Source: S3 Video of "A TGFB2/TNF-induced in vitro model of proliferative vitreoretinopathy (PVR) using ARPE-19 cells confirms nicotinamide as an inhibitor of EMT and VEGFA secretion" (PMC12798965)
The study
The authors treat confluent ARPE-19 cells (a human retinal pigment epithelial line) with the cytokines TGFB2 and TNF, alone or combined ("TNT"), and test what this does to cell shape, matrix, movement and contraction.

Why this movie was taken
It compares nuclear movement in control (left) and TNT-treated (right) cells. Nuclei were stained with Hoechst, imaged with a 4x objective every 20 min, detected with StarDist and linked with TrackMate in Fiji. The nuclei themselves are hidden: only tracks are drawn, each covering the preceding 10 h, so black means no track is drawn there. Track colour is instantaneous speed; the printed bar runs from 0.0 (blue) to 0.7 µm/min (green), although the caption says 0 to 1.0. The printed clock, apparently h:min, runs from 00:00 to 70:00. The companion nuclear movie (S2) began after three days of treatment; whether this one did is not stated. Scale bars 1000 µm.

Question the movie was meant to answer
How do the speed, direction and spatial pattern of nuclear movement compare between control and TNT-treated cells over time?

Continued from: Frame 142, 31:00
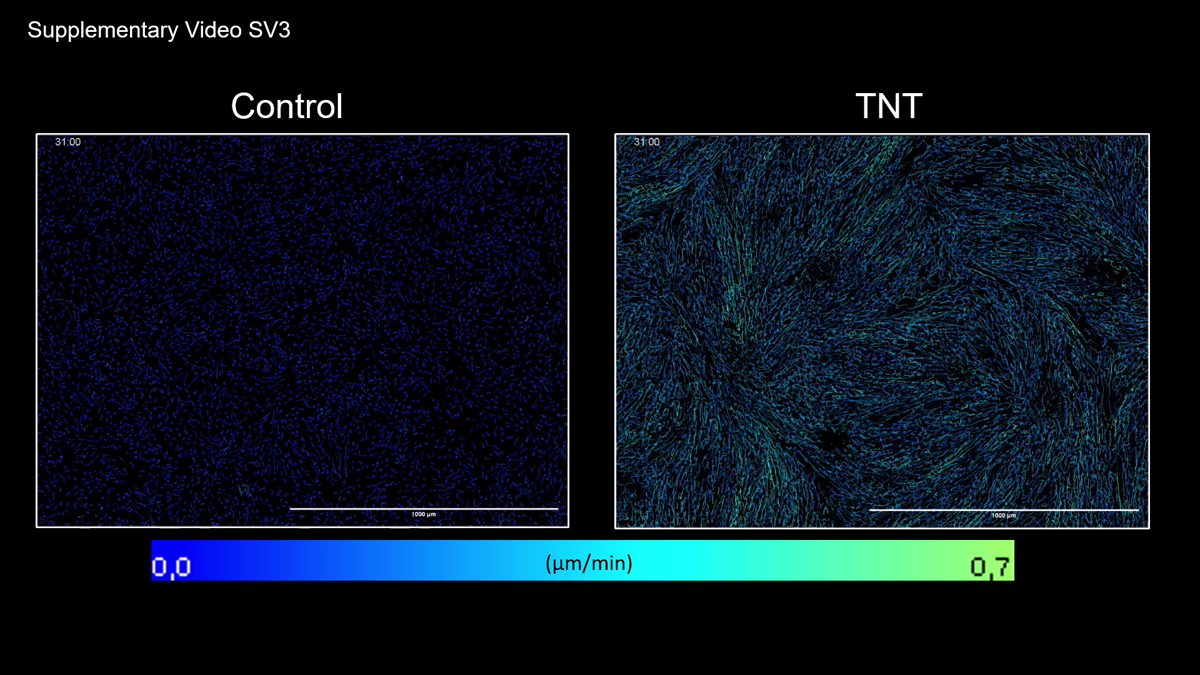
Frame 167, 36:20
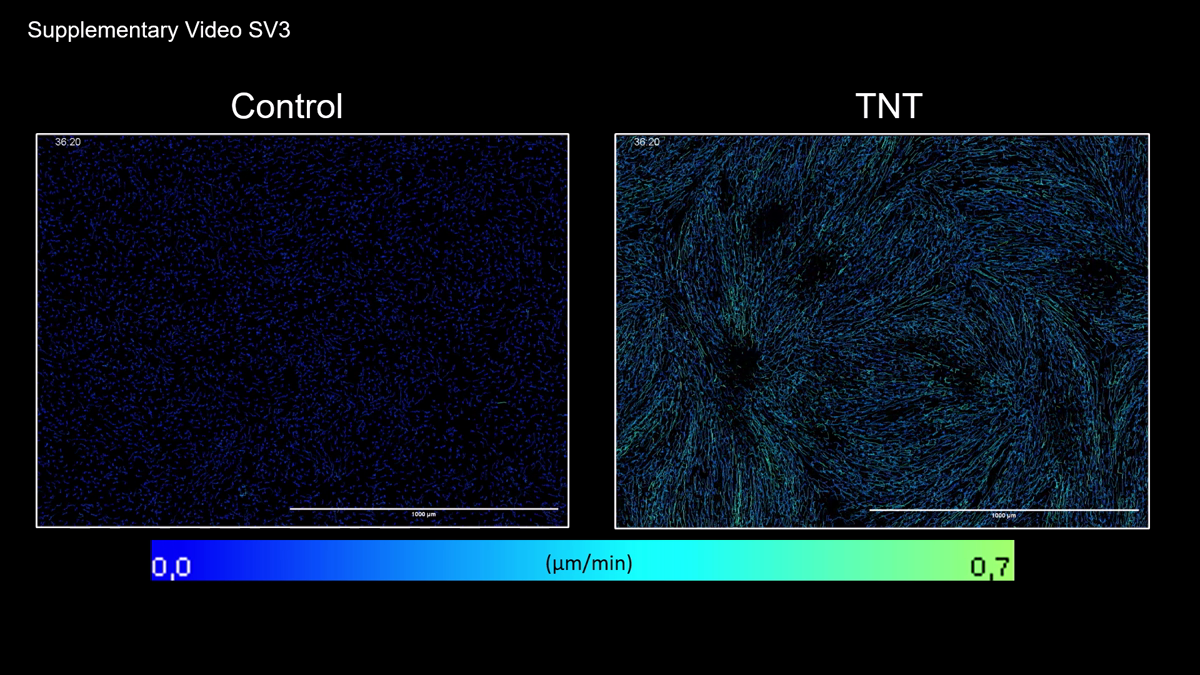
The TNT-treated cells now pile up at the left node itself, where their streams meet. A track-free patch emerges there early in the interval and grows to roughly 100–150 µm, ringed by largely radial paths, with the fast longitudinal stream ending at its upper edge. The companion nuclear movie shows a dense cluster at this spot, at about 1.7–1.8 times the typical nuclear signal, not a hole. Net movement toward the node over these hours is weak, about 0.02 µm/min and little above that around other points, so cells probably accumulate through two-way traffic that slows or stalls where alignments conflict rather than through a strong inward pull.

The pile above the centre persists, a neighbour forms on its upper left, and the one near the right edge enlarges. Paths cross part of the patch below the centre again within about three hours, yet its nuclei stay just as crowded, so tracking has partly recovered and no gap has been refilled. Treated streams keep their axes but begin to slow, while control cells stay nearly still without comparable patches.

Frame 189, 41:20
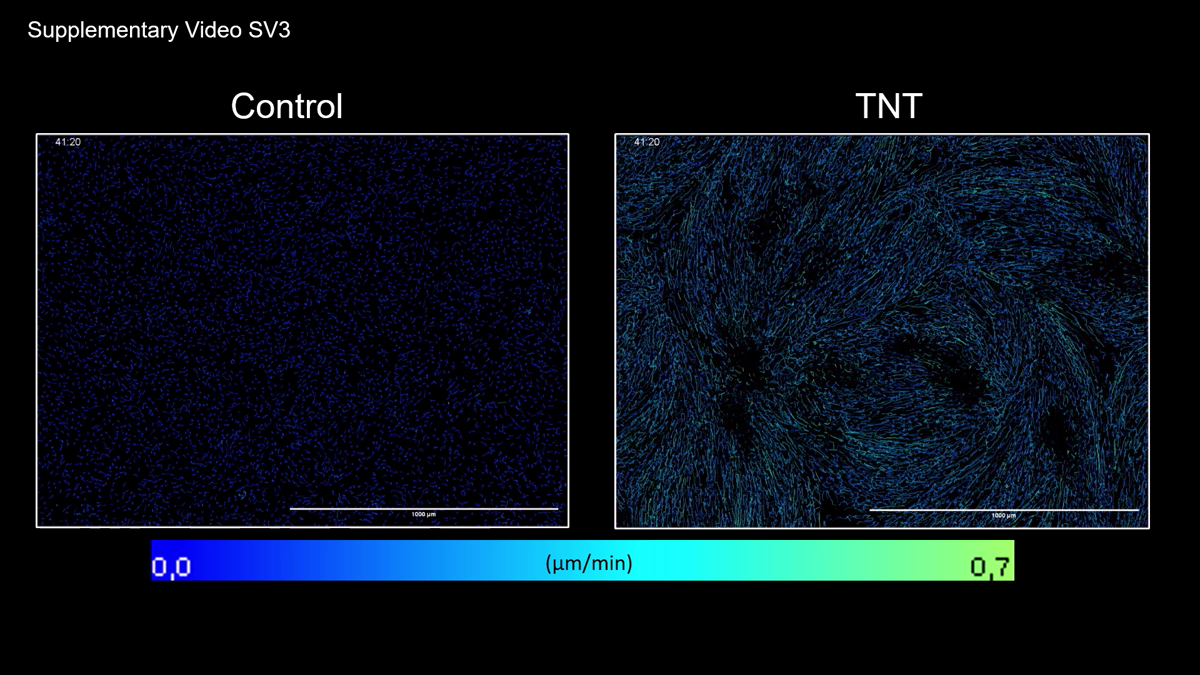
The TNT-treated cells keep building clusters at new sites. Two patches just below and to the right of the centre deepen and nearly merge into a track-free area roughly 300–400 µm long, while another opens in the lower right and reaches roughly 100 by 200 µm. A second forms just below the left node. In the companion nuclear movie all of these are crowded, at roughly 1.5–2 times the typical nuclear signal. Paths cross most of the patch above the centre again and partly reoccupy its upper-left neighbour, but nuclei there are no less dense, so these clusters have become trackable again rather than dispersed.

Short, often fast tracks appear inside several patches. They are probably nuclei detected only intermittently in a crowd, where a wrong link to a neighbour reads as speed. Paths mostly curve around the central pile rather than pointing into it, and net inward movement there is still weak, so cells seem to circulate past the cluster while it grows.

Treated cells slow modestly, to about 0.2 µm/min, most clearly in the left longitudinal stream, but still far outpace the nearly stationary control cells.

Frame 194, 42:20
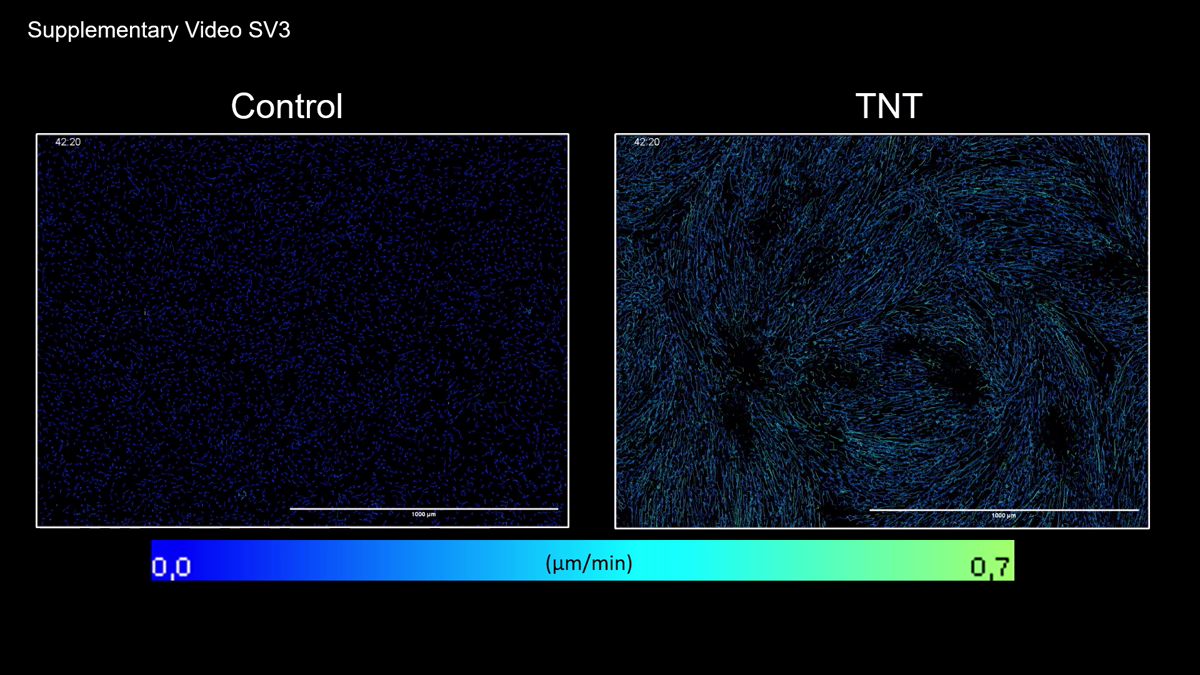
Neither sheet visibly changes its behaviour over this hour. The TNT-treated cells keep their streams, speeds and gaps: the pair at and just below the left node, the large one beside the centre and the one in the lower right all stay open at about the same size.

This steadiness is expected. At the roughly 0.1–0.25 µm/min of most treated paths, a cell advances only about 6–15 µm in an hour, about a cell length or less, and nine-tenths of the drawn history is carried over. The remodelling therefore proceeds at the pace of cell migration over many hours. Nothing here resembles the abrupt, large-scale recoil expected if a tense sheet tore and snapped back, although slow contraction remains possible.

Control cells remain almost stationary. The few isolated faster marks among them are too small and scattered to indicate renewed migration, and are probably single moving cells or linking errors.

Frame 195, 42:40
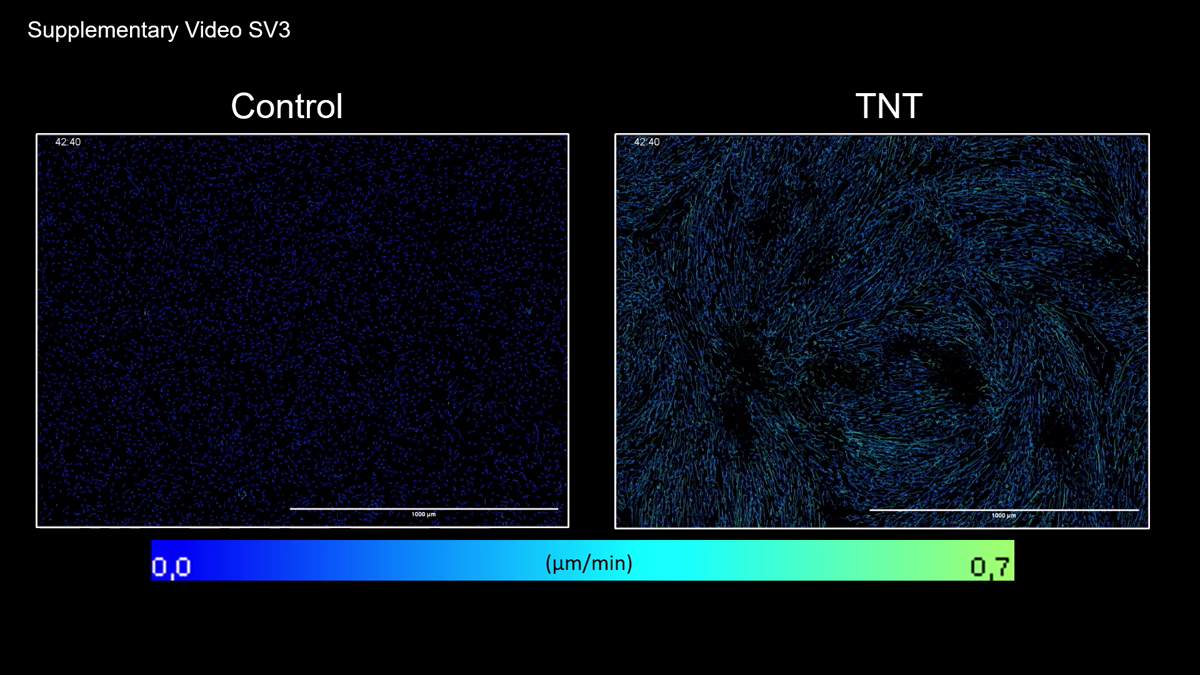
Neither sheet visibly changes over this single 20 min step. The TNT-treated cells keep the same streams, and the track-free patches at and just below the left node and beside the centre keep their outlines. At the speed of most treated paths, a cell advances only about 2–5 µm in this time, well under a cell length, so this says little about whether the clusters there are growing or dispersing. It does show no sudden tear or recoil.

The low-track area between the node and the centre still holds short, relatively fast tracks. Nuclei there are about twice as crowded as in the typical sheet, so these are probably briefly detected nuclei and linking errors within a pile, not cells crossing open ground. Control cells remain almost stationary.

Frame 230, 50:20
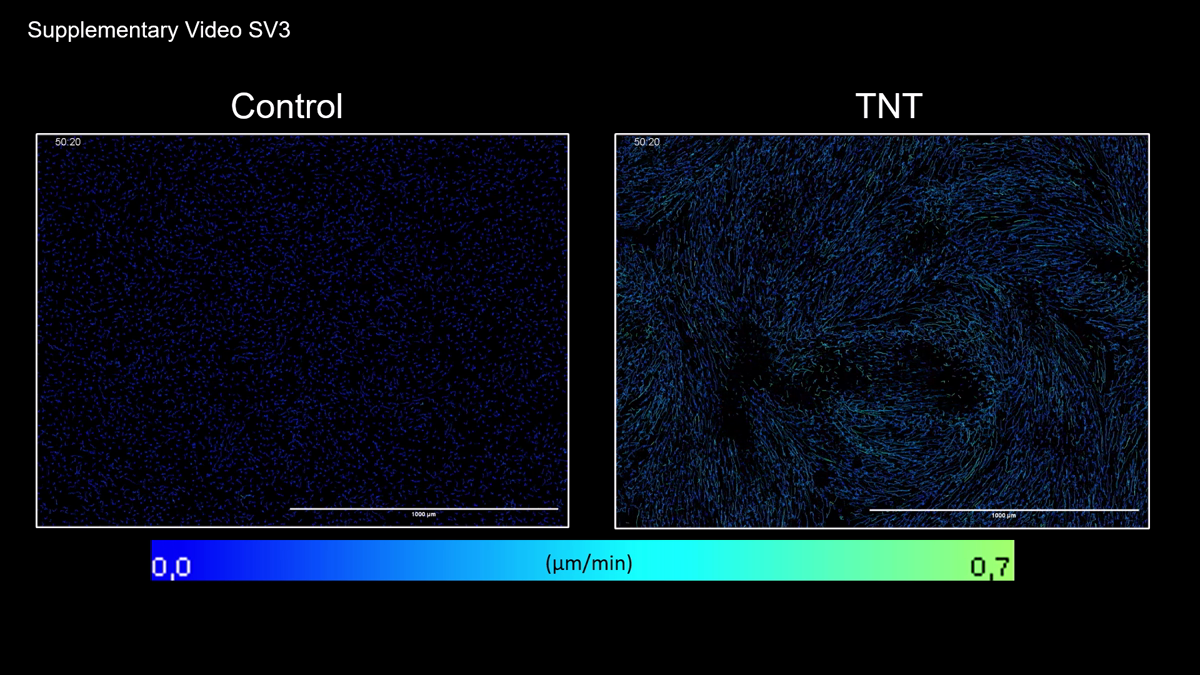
The TNT-treated cells are gathering their clusters along one axis. The low-track area between the left node and the centre gradually deepens, leaving an irregular, nearly continuous band roughly 900 µm long that links the node patches to the central one. In the companion nuclear movie this band is crowded, at about twice the typical nuclear signal, so it is a ridge of piled cells and not a tear. Meanwhile paths cross most of the lower-right patch, mainly after about 46 h, and a new cluster, also more than twice as dense, forms above the centre and slightly to its right.

Paths still curve around the right end of the band, but the same nuclei now show a clear net drift toward the centre of about 0.05–0.06 µm/min, well above that around most other points, while movement around the left node has turned outward. The central pile is therefore growing as an attractor, probably through contraction, converging migration, or both. Inside it, short, fast tracks become more numerous, as expected of crowded nuclei that are linked wrongly.

Treated streams slow to about 0.165 µm/min yet still far outpace the nearly stationary control cells, which show no comparable clusters.

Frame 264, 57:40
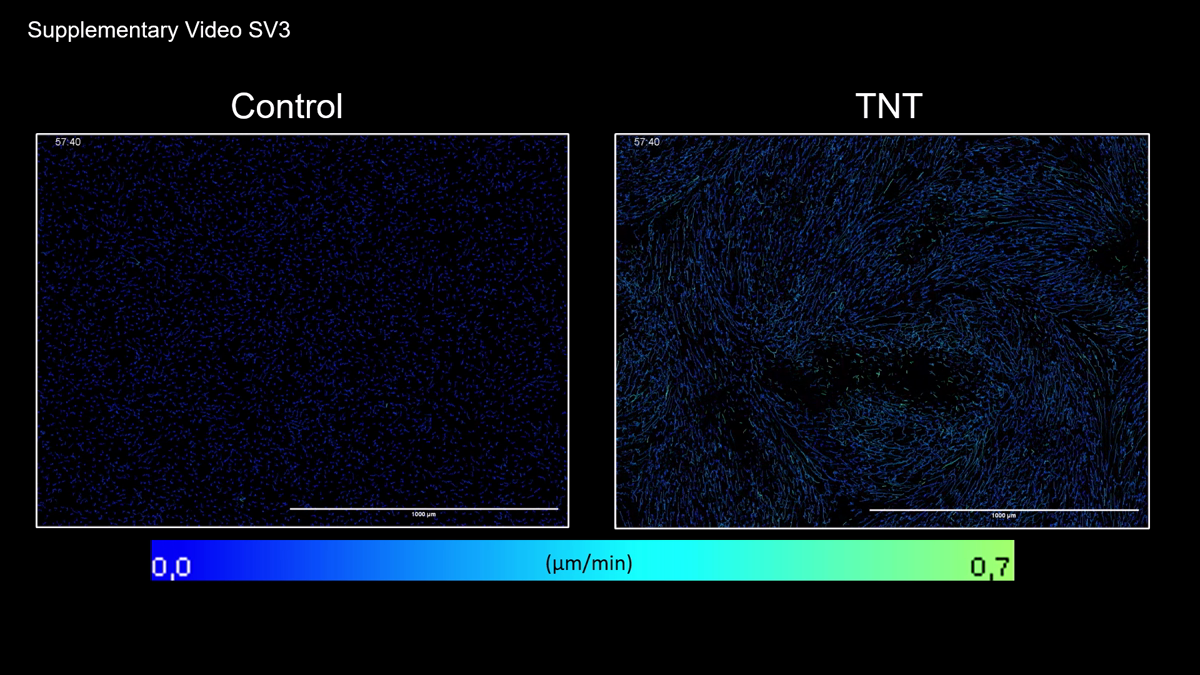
The TNT-treated cells are consolidating the ridge into one elongated central pile, roughly 800 by 200 µm, while it separates from the left node. Its middle portion gradually loses most remaining long paths by about 54 h, as the nuclear signal there, seen in the companion movie, climbs to around three times that of the typical sheet. Paths progressively cross the upper node patch as its nuclei thin out, so the node cluster is dispersing, and the same nuclei keep a net drift toward the centre of about 0.06 µm/min. Near the right edge, another cluster becomes rounder and denser, with partly radial paths around it, but shows no clear net inflow.

Inside the central pile and the one above it, nuclei leave short but often fast tracks. At 0.4 µm/min, a nucleus followed for an hour would cover about 24 µm if it kept straight, so these marks probably reflect brief detection and linking errors within crowded, multilayered cells.

Treated streams slow further, to about 0.14 µm/min, including the swirl around the pile's right end, perhaps through crowding or stiffer matrix. Control cells remain nearly stationary.

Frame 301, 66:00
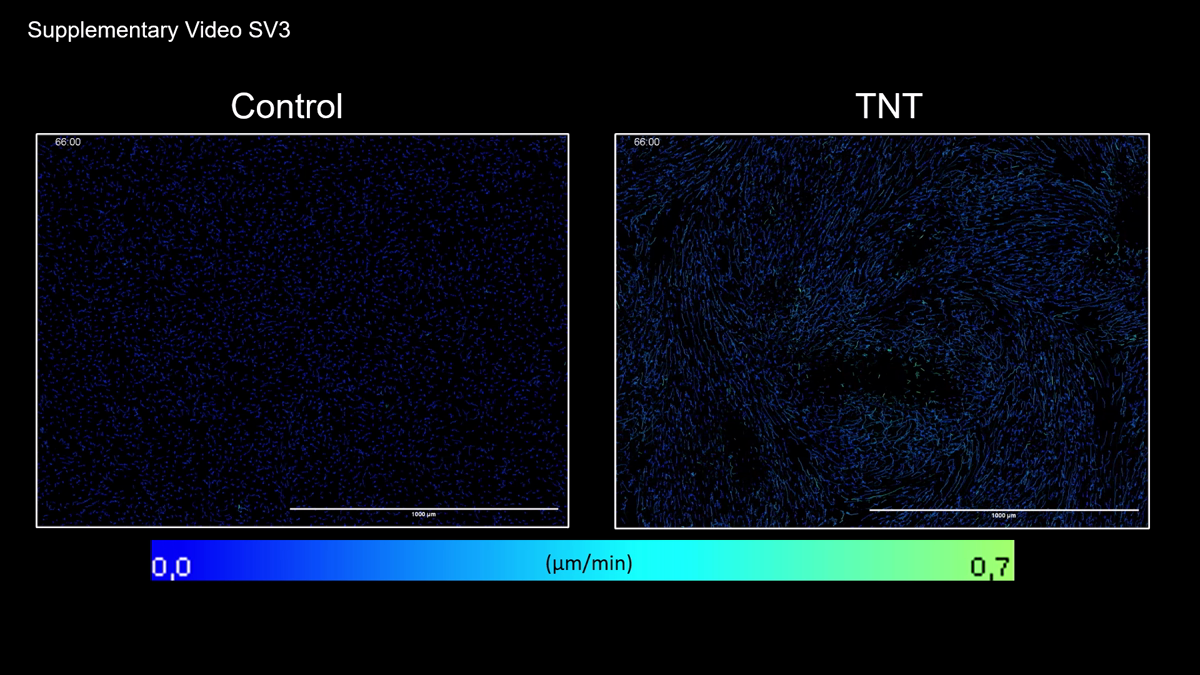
The TNT-treated cells are compacting their main pile while the sheet thins elsewhere. The central track-free area shortens to roughly 600–650 µm as paths cross its left end, but its nuclei become still denser, at nearly three times the typical signal in the companion movie, and nearby cells keep drifting inward at about 0.05 µm/min. The pile is therefore tightening rather than being filled in like a wound. The patch above the centre also contracts to a small core that stays about 2.5 times as dense.

Other low-track patches now have a different cause. Just above the central pile, at the upper left and within the lower-right longitudinal stream, nuclei have thinned to about half the typical signal, so cells have left these places, probably drawn into the piles or lost by detachment. The lower-left patch is instead crowded, as is the right-edge one, which extends upward along the border as its lower part is partly recrossed.

Treated paths shorten and slow further, to about 0.12 µm/min, though they remain longer and faster than those of the nearly immobile control cells. The left longitudinal stream still keeps its axis, so alignment outlasts fast migration.

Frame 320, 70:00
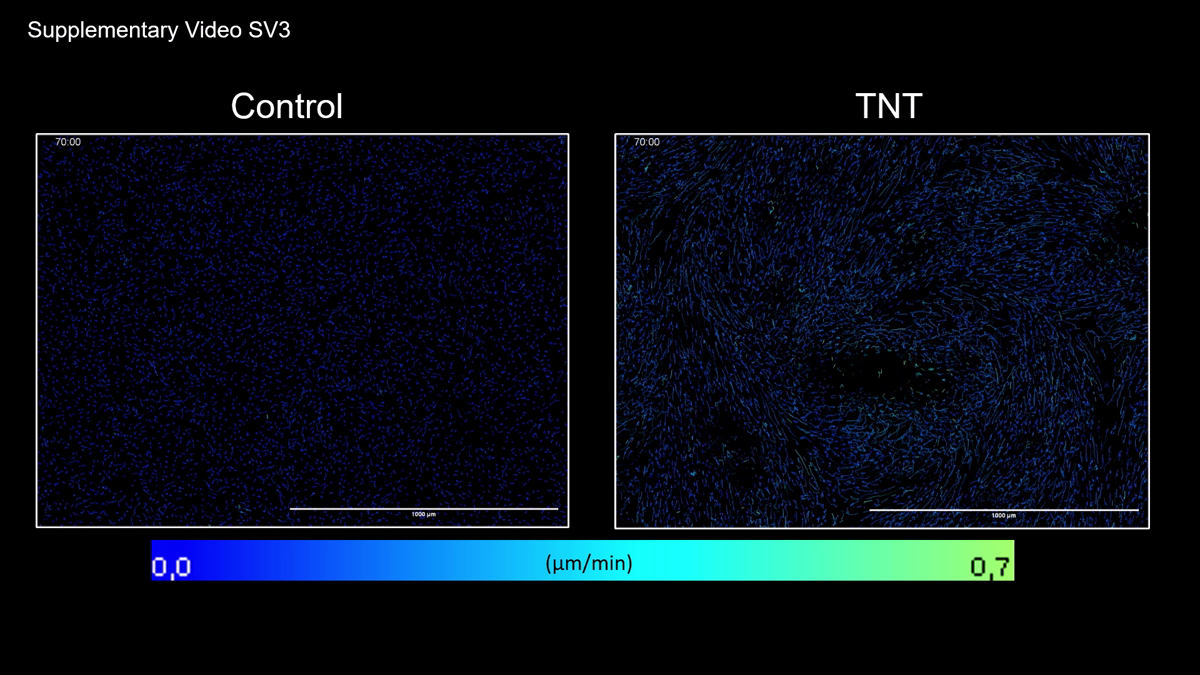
The TNT-treated cells end the recording with one dominant, compact pile and several smaller ones. The central track-free area shrinks to roughly 550 µm while its nuclei reach about three times the typical signal in the companion movie, so the pile has tightened, and a weak net drift toward it continues. The short, fast tracks on its flanks, around an emptier core, are probably nuclei intermittently detected at the edge of the crowd. Paths now cross nearly all of the patch above the centre, and the right-edge one shrinks as short tracks appear inside it, but both sites stay more than twice as dense as the sheet. Tracking has recovered there without the clusters dispersing. The lower-left cluster remains.

Treated paths slow slightly further, to about 0.12 µm/min, yet keep their aligned domains, while control cells remain almost stationary near 0.04. Over 70 h, control cells therefore crowd and settle, whereas treated cells align, stream both ways along shared axes and gather into aggregates before slowing. TNT probably sustains this through altered adhesion, traction or matrix, but the tracks cannot separate those causes.

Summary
ARPE-19 cells form an epithelial sheet in which adhesion and crowding limit movement. In other work, TGFB2 and TNF together push these cells toward a mesenchymal state and into piled-up aggregates (PMC5515442). Nuclear tracks report the resulting motion here, but not cell shape, junctions or matrix. The companion nuclear movie (S2) shows the same cells, recorded after three days of pretreatment, and reveals what lies where tracks are missing.

At 01:40 both sheets moved in small aligned patches and had covered nearly the same ground. Treated cells then sped up, to about 0.22 µm/min by 06:00 and 0.25 µm/min between about 16 and 28 h, while their streams joined into aligned domains several hundred micrometres across. Control cells held about 0.16 µm/min for 8–10 h, spread into sparse edges, then slowed steadily until about 40 h, as their nuclei became about a third more numerous. From about 25 h, track-free patches opened in the treated sheet. The main ones are dense nuclear clusters, and one central cluster grew and tightened to 70:00. Treated cells slowed late but kept their alignment. Neighbour alignment, oriented matrix and stronger traction probably sustained the streams, though none is visible here.

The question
The movie answers this largely, with its companion. Speed: treated cells start about equal to control, move about 40% faster by 06:40 and about four times faster by 31:00, then slow to about 0.12 against 0.04 µm/min at the end. The speed shading exaggerates the earliest difference. Spatial pattern: control cells lose their weak streams and become evenly near-stationary, whereas treated cells form lasting curved streams (31:00) and clusters (42:40, 70:00).

Direction: the drawn paths show axes only, but the same nuclei in S2 show treated streams running both ways, with about a third of aligned neighbours opposed from 12 h. From about 42 h they also show net movement toward the central cluster, at about 0.05 µm/min. Treated paths are no straighter than early control paths, so speed and shared axis, not fewer turns, set them apart. With one field per condition and no single-cytokine arm, the movie cannot show reproducibility or each cytokine's contribution.

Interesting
1. The large track-free patches are piles, not holes: nuclear signal there is 1.5–3 times that of the typical sheet, while smaller late patches are truly thinned to about half. That is fairly sure; whether the piles are multilayered or contractile is not. A separate treated culture in the phase-contrast movie (S1) tears open and retracts, so tension is plausible. Confocal stacks would show layering, and blebbistatin would test whether aggregation needs contraction.

2. Treated streams meet at a node on the left, where a pile forms by 36:20 and later disperses as cells gather at the centre. In myoblasts and RPE1 cells, cells accumulate and layer at stationary nematic defects (PMC10019763). I have low confidence that this applies here, because other piles form away from the node and inflow to it was weak. Mapping defects across many fields, with traction microscopy, would test for an association.

3. Treated alignment outlasts fast migration. Cells may have laid down oriented matrix that guides them and later restrains them. The pattern is fairly sure, the cause a guess; crowding or cytokine depletion could also slow them. Imaging fibronectin, reseeding untreated cells on decellularised matrix and replenishing cytokines would separate these.

